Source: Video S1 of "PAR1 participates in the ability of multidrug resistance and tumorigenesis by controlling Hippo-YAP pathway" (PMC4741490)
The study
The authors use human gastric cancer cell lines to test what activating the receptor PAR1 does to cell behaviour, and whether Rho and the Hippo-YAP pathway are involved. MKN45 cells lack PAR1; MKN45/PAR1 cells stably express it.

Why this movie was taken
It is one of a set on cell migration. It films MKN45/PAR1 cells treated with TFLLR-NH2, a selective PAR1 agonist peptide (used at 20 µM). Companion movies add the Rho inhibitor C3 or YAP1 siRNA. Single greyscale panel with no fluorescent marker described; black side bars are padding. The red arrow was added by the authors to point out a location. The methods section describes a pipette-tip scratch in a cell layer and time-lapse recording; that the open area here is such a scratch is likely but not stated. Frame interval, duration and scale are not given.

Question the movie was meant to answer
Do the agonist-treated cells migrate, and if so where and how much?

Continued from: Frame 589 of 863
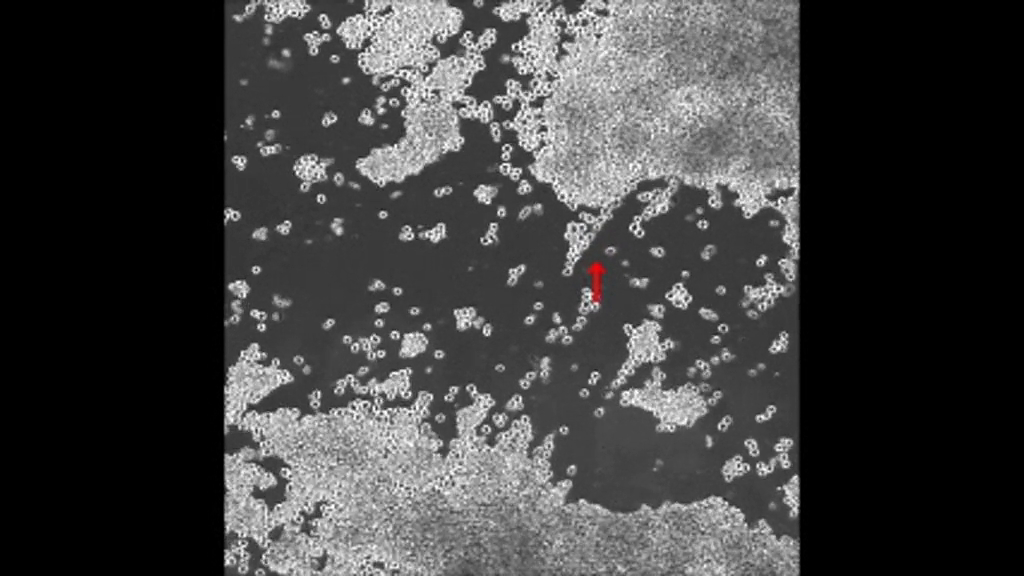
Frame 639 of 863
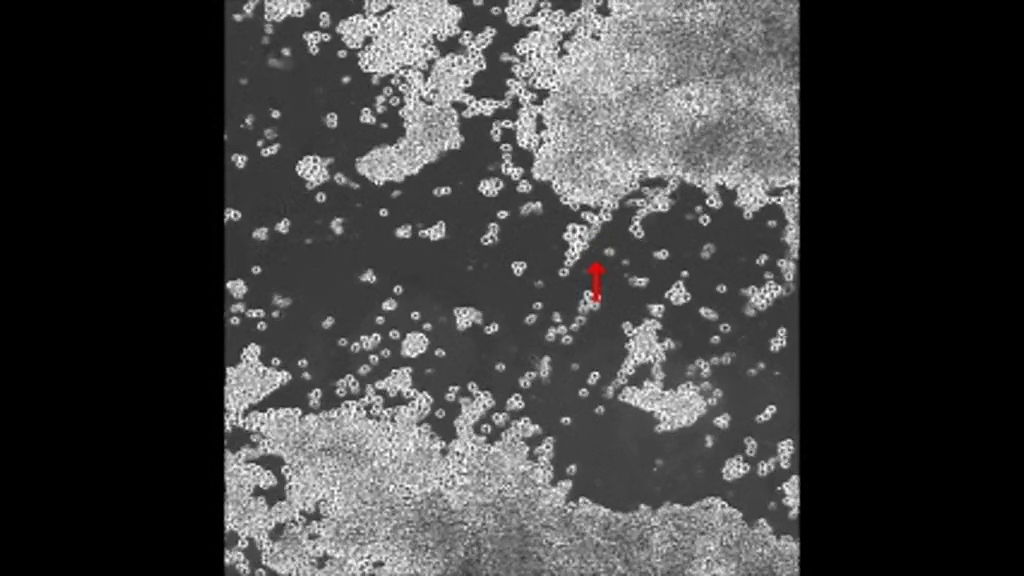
The cells keep closing small spaces between neighbours while the wide gap stays open. Along the strip-facing flank of the upper mass, loose clusters pack into a fuller column, and the clump on the strip's side draws out into a short file reaching back toward them, so the loosening there was partly reversible. Even the ball shed earlier is coming back: it moves almost one cell diameter toward the corner it left while small groups beside it hold still, so it is not simply drifting away. Two islands in the gap gain a second bridge early in the interval and keep it, enclosing a small opening. Short-range crawling captured by cell–cell adhesion would explain these moves.

Contacts also fail: the file joining the lobe to the wedge near the arrow loses its taut, straight edge late on and becomes looser. That fits relaxed tension or a broken contact, while the wedge's tip shifts by less than a cell diameter. A projection on the lower front thins into a loose chain. PAR1–Rho contractility could contribute, but neither main front advances appreciably.

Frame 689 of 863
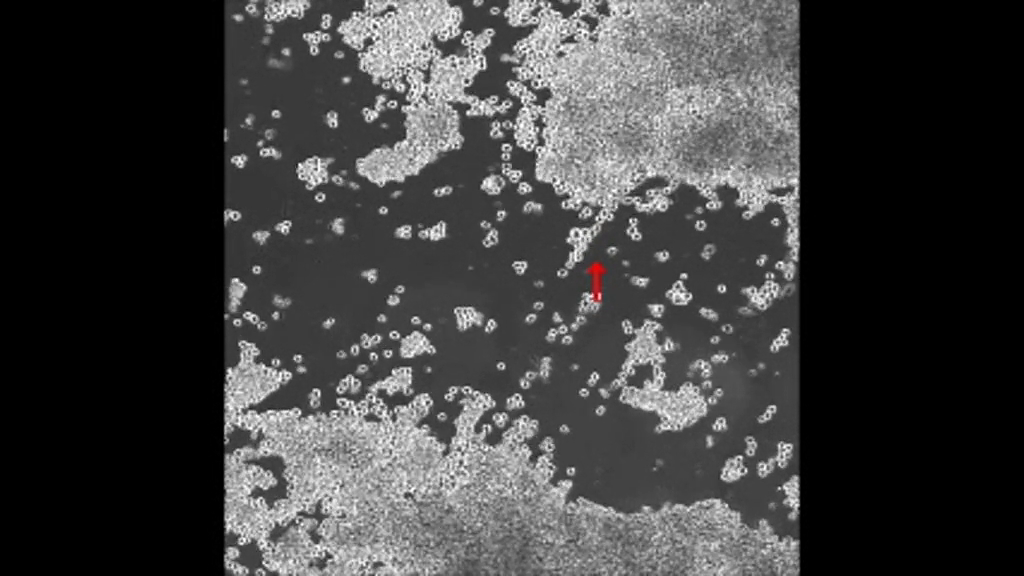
The cells keep trading contacts at the edges of the masses, with cohesion restoring some links as others fail. Near the arrow, the file between the lobe and the wedge draws straight again late in the interval, so the slackening I noted was not a lasting break. The wedge's tip gains almost nothing, which fits cells pulling on a tethered file better than travelling along it. On the lobe's other side, a short projection parts from the margin, leaving a few round cells while the edge behind it packs together.

At the lower front, the tip of one column gathers cells sideways into a hook, and a round cluster in the gap loosens into a less regular group that reaches a neighbouring cell. Small openings near the far corner of the lower mass widen, so the filling of its holes is not uniform.

Local tension and short crawling, perhaps aided by PAR1–Rho contractility, probably drive these exchanges, but poor anchorage remains possible. Neither main front advances.

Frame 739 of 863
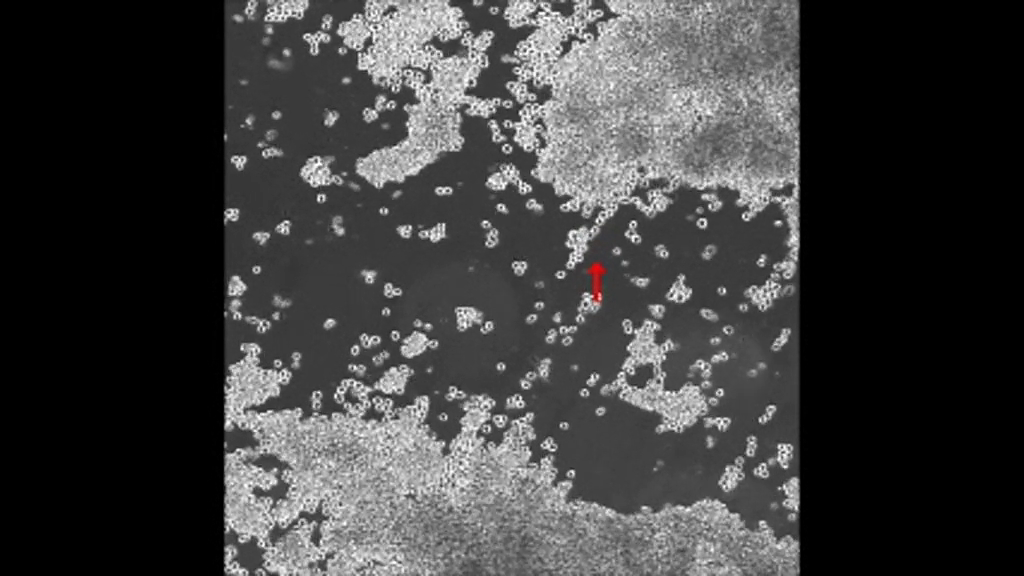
The ball that the upper mass shed has now come most of the way back. It continues toward the corner and meets the hanging file between the mass and the strip, whose cells collect beside it, so that file and ball become one larger cluster. Its return, past neighbours that barely shift, fits slow movement of a cohesive group, perhaps drawn along by contacts with the file, better than passive drift.

The lower mass keeps exchanging cells with the groups just outside it, and its front gains little overall. The flat island beyond this edge draws in its tail and rounds up, while a neighbouring cluster opens into a loose ring of round cells that reaches toward the sheet from mid-interval. The hook on the nearby column lasts through much of the interval, then parts near the end, so that gathering was temporary. Inside the mass, cells progressively cross part of a cleft. Cohesion and cortical tension probably compact some groups while weaker contacts fail; PAR1–Rho contractility could contribute, as could poor anchorage. The wedge near the arrow thickens slightly, but its foremost cell steps just clear of the tip and the lobe barely advances, so sustained closure is still absent.

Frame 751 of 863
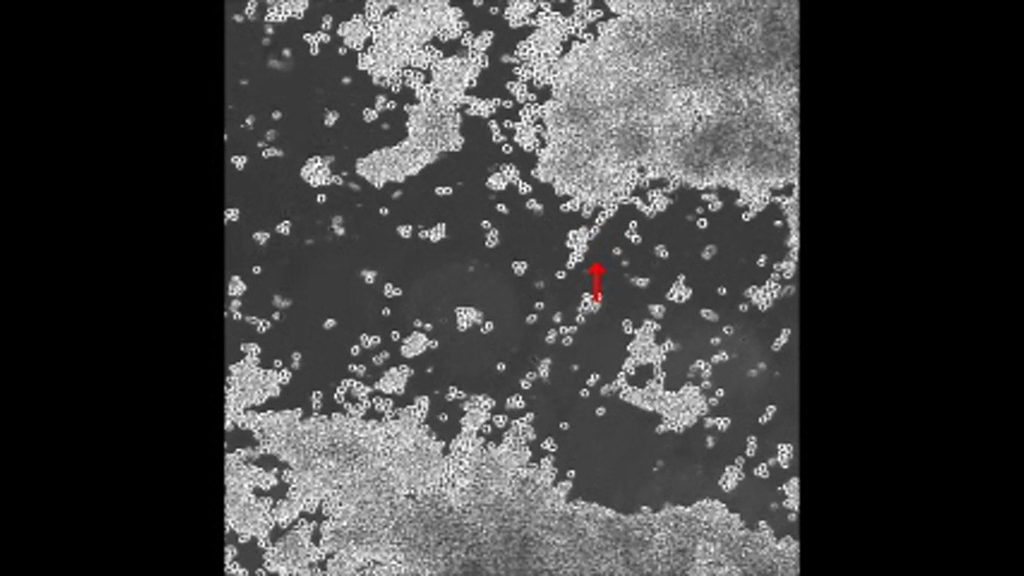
The same moment is shown again, with the image held unchanged. The small group that parted from the hooked column, the loose ring and the file from the lobe to the wedge therefore keep their places by repetition, and no balance of tension and adhesion can be inferred from it. What the image does confirm is that the wide gap is open and the file still reaches the wedge at this time; it says nothing about PAR1, Rho or YAP.

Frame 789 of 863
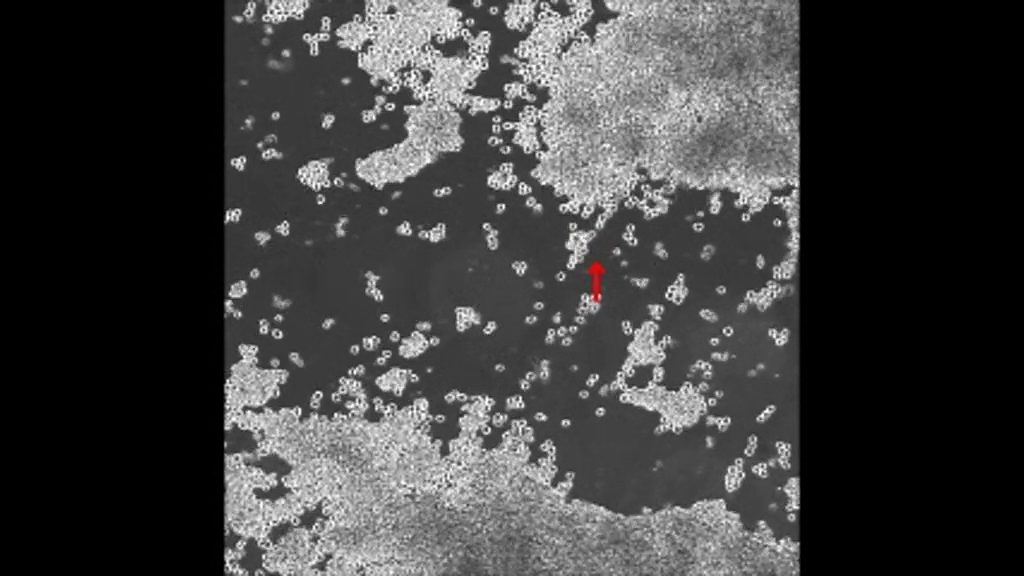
Small groups of cells are coming together again in the gap, while contacts near the larger masses loosen. Beyond the lower front, two sets of round cells converge by about two cell diameters, touch after mid-interval and end as a short chain while nearby singles barely shift, so uniform drift does not explain it. The loose ring of round cells also draws in steadily, filling its centre and reaching the sheet's edge. Brief crawling captured by cell–cell adhesion probably drives both, with cortical tension helping the ring collapse.

Ahead of the arrow, the file from the lobe loses its hold on the wedge in the later part of the interval, opening a space about half a cell wide. The free end of the file hardly recoils, so it either carried little tension or was held by the substrate. Beside the lobe, cells at the upper mass's margin separate into a looser fringe with small openings, and the upper strip opens internally near its waist. The lower mass's cleft changes shape without closing, so the earlier crossing there was not lasting closure. PAR1–Rho contractility could promote these exchanges, as could weak anchorage. The lobe and the lower front's smooth stretch hardly advance.

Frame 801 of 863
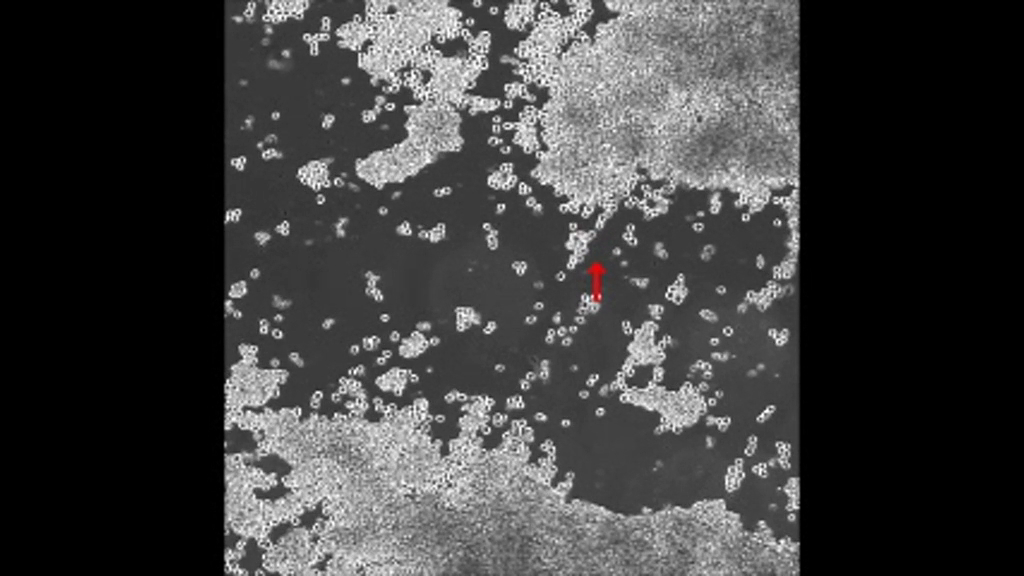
No new view of the cells is available, because the recording is holding the previous image. The short chain beyond the lower front, the collapsed ring, the loosened fringe beside the lobe and the small space between file and wedge all appear unchanged for that reason. The interval therefore tests neither the strength of those contacts nor whether PAR1-driven motility continues; the gap is open, as it was.

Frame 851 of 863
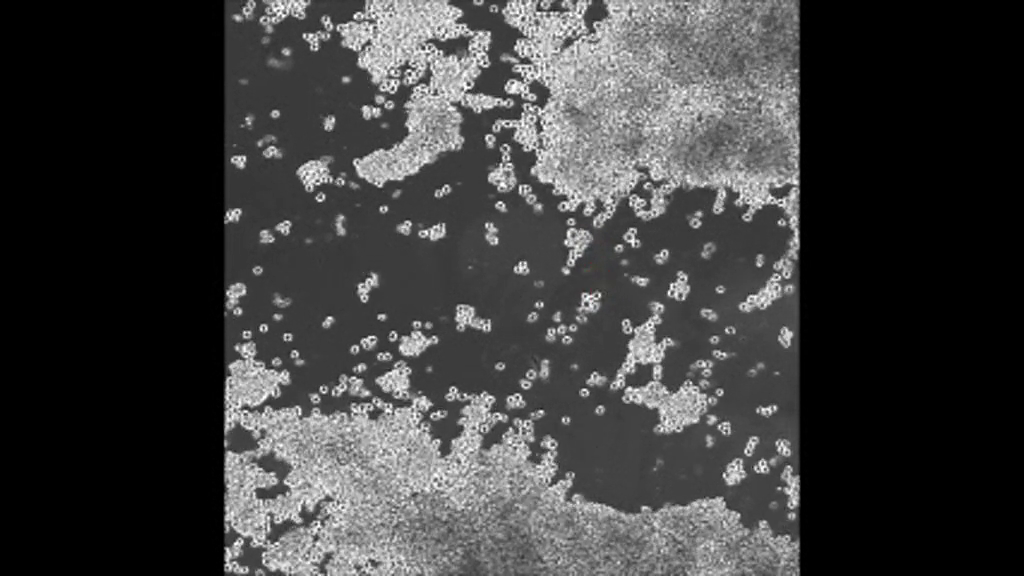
The wedge near the arrow is now cut off from the mass. The space between it and the lobe's file widens early in the interval and reaches about two cell diameters between facing cells, while the wedge pulls in its trailing end and becomes more compact. Cortical tension and cohesion probably round up the freed group. At its tip, the single cell that had stepped ahead moves back and touches it again, so the wedge does not lengthen into the gap; the lobe behind hardly moves.

Small groups continue to capture nearby cells without either sheet advancing. Beyond the upper mass, the returned ball gathers a short file, mostly in the later part of the interval. Farther into the gap, another cluster and a neighbouring pair close a space of about one cell diameter and stay joined. A loose chain nearby bends and bunches in place. These separate moves, beside almost stationary singles, fit brief crawling captured by cell–cell adhesion better than uniform flow. PAR1–Rho contractility could contribute, but weak anchorage could too. The authors' arrow disappears at the end, revealing a round-cell group it had partly covered, not new arrivals. The C-shaped island's lower arc rounds up. Late in the recording, motility remains local and reversible, and the wide gap is still open.

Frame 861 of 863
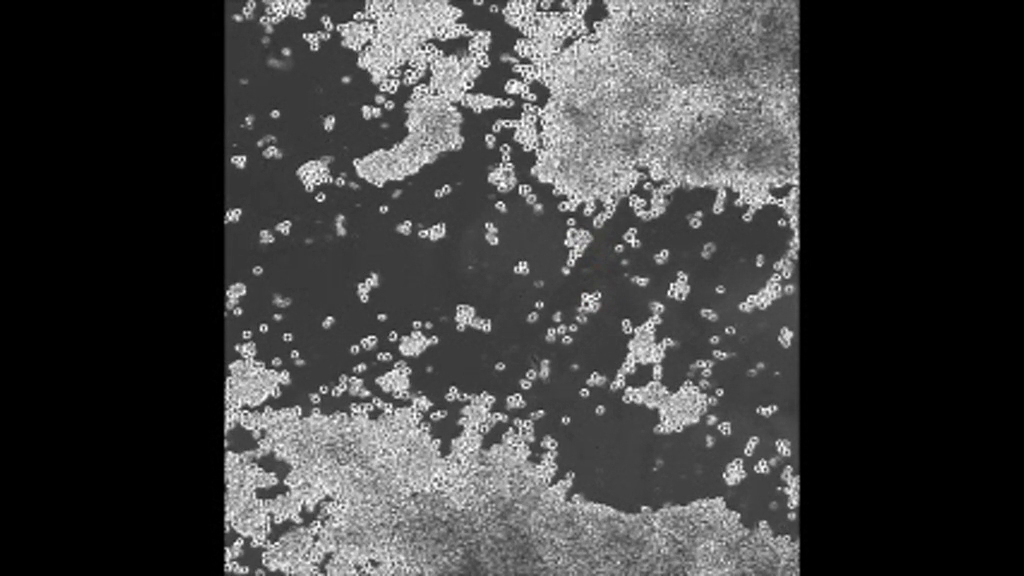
The closing frames repeat the last image, so they show no further behaviour. In it, the wedge that the arrow had marked lies separate from the lobe with its foremost cell touching again, the recently joined cluster and pair are together, and thin strands still connect or nearly connect the two parts of the C-shaped island.

The movie as a whole shows real but limited motility: cells reshuffle, shed and recapture one another within a few cell diameters, mostly at ragged edges and among islands. One group left the upper mass, travelled and came back. The main fronts gain little, the lower front's smooth stretch even draws back by about one cell diameter, and the gap stays open. Most cells remain round, which probably reflects weak substrate traction. PAR1–Rho contractility could drive part of this, but cells given C3 or YAP1 siRNA in the companion movies are also round, also shift locally and also leave their gaps open, so one field of each cannot show it; untreated cells would be needed as well.

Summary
The cells, almost certainly PAR1-expressing MKN45, behave as a cohesive, weakly spread population in which cell–cell adhesion and tension seem to outweigh traction on the substrate. At frame 1, dense masses flank a cell-poor gap holding scattered round cells. By frame 51 the sheets have drawn back slightly, the island beside the arrow has moved about two cell diameters, and a clump has settled from the medium, adding cells without migration. The lobe near the arrow bulges by about one and a half cells by 251; a neighbouring string extends by 151 but shortens by 201. The upper mass sheds a ball of cells by 239, which travels over three cell diameters by 339, later turns, and by 739 has come back to join a file beside the mass. Cells bridge the lower front and nearby islands by 339, then partly scatter by 439. The lobe's chain and the island form a tether by 339 and a wedge by 589, but the wedge is cut off again by 777–803. At 861 the gap is still open. PAR1–Rho contractility could contribute, but neither Rho nor YAP activity is visible.

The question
The movie answers this partly. Cells do move, mainly at ragged margins and among islands in the gap, usually over a few cell diameters and often reversibly. Frames 239–739 show a group leaving the upper mass and returning; 489–539 and 739–789 show small groups moving and joining while neighbours stay still, which argues against uniform drift. At the arrow, which the authors use to mark where cells often migrated, the projection is largely an island captured by a chain from the lobe (251–589), and it separates again. Frames 1 and 861 show no sustained closure. Weak anchorage could explain some moves. The recording consists of 69 images, each held for about a dozen frames, so the apparent pauses at 251–263, 339–351, 739–751, 789–801 and 851–861 are not rests of the cells. Speed cannot be given without scale and timing. In the companion C3 and YAP1-siRNA movies the cells are also round, most isolated cells also move only a small fraction of a cell diameter over eight images, and the gaps also stay open; with one field each and no untreated movie, PAR1 dependence cannot be judged here.

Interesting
1. Ragged margins exchange cells while the lower front's smooth stretch does not advance and even draws back by about one cell diameter, most of it by frame 101. Tighter junctions or edge tension may compact smooth margins. The difference is clear; its cause is uncertain. E-cadherin and phospho-myosin staining, then local laser cuts, could test this.

2. Groups relocate while their cells stay round, with no lamellipodia resolved (489–539, 739–789), and the shed ball reverses course (251–739). This could be contractility-driven, amoeboid-like movement, pulling by neighbours, or slipping of poorly anchored cells. I am sure of the movement, unsure of the mode. High-magnification imaging of actin and focal adhesions, with ROCK or Rac inhibition on substrates of different adhesiveness, would separate these.

3. The file behind the wedge slackens by 639, straightens by 689 and parts by 777, after which its free end barely recoils while the wedge compacts. Chains may carry some tension, but little is seen to be released here, or the substrate holds the cells. Confidence is moderate for the shapes, low for force. Traction-force microscopy and cutting an intact file to look for recoil would test it.

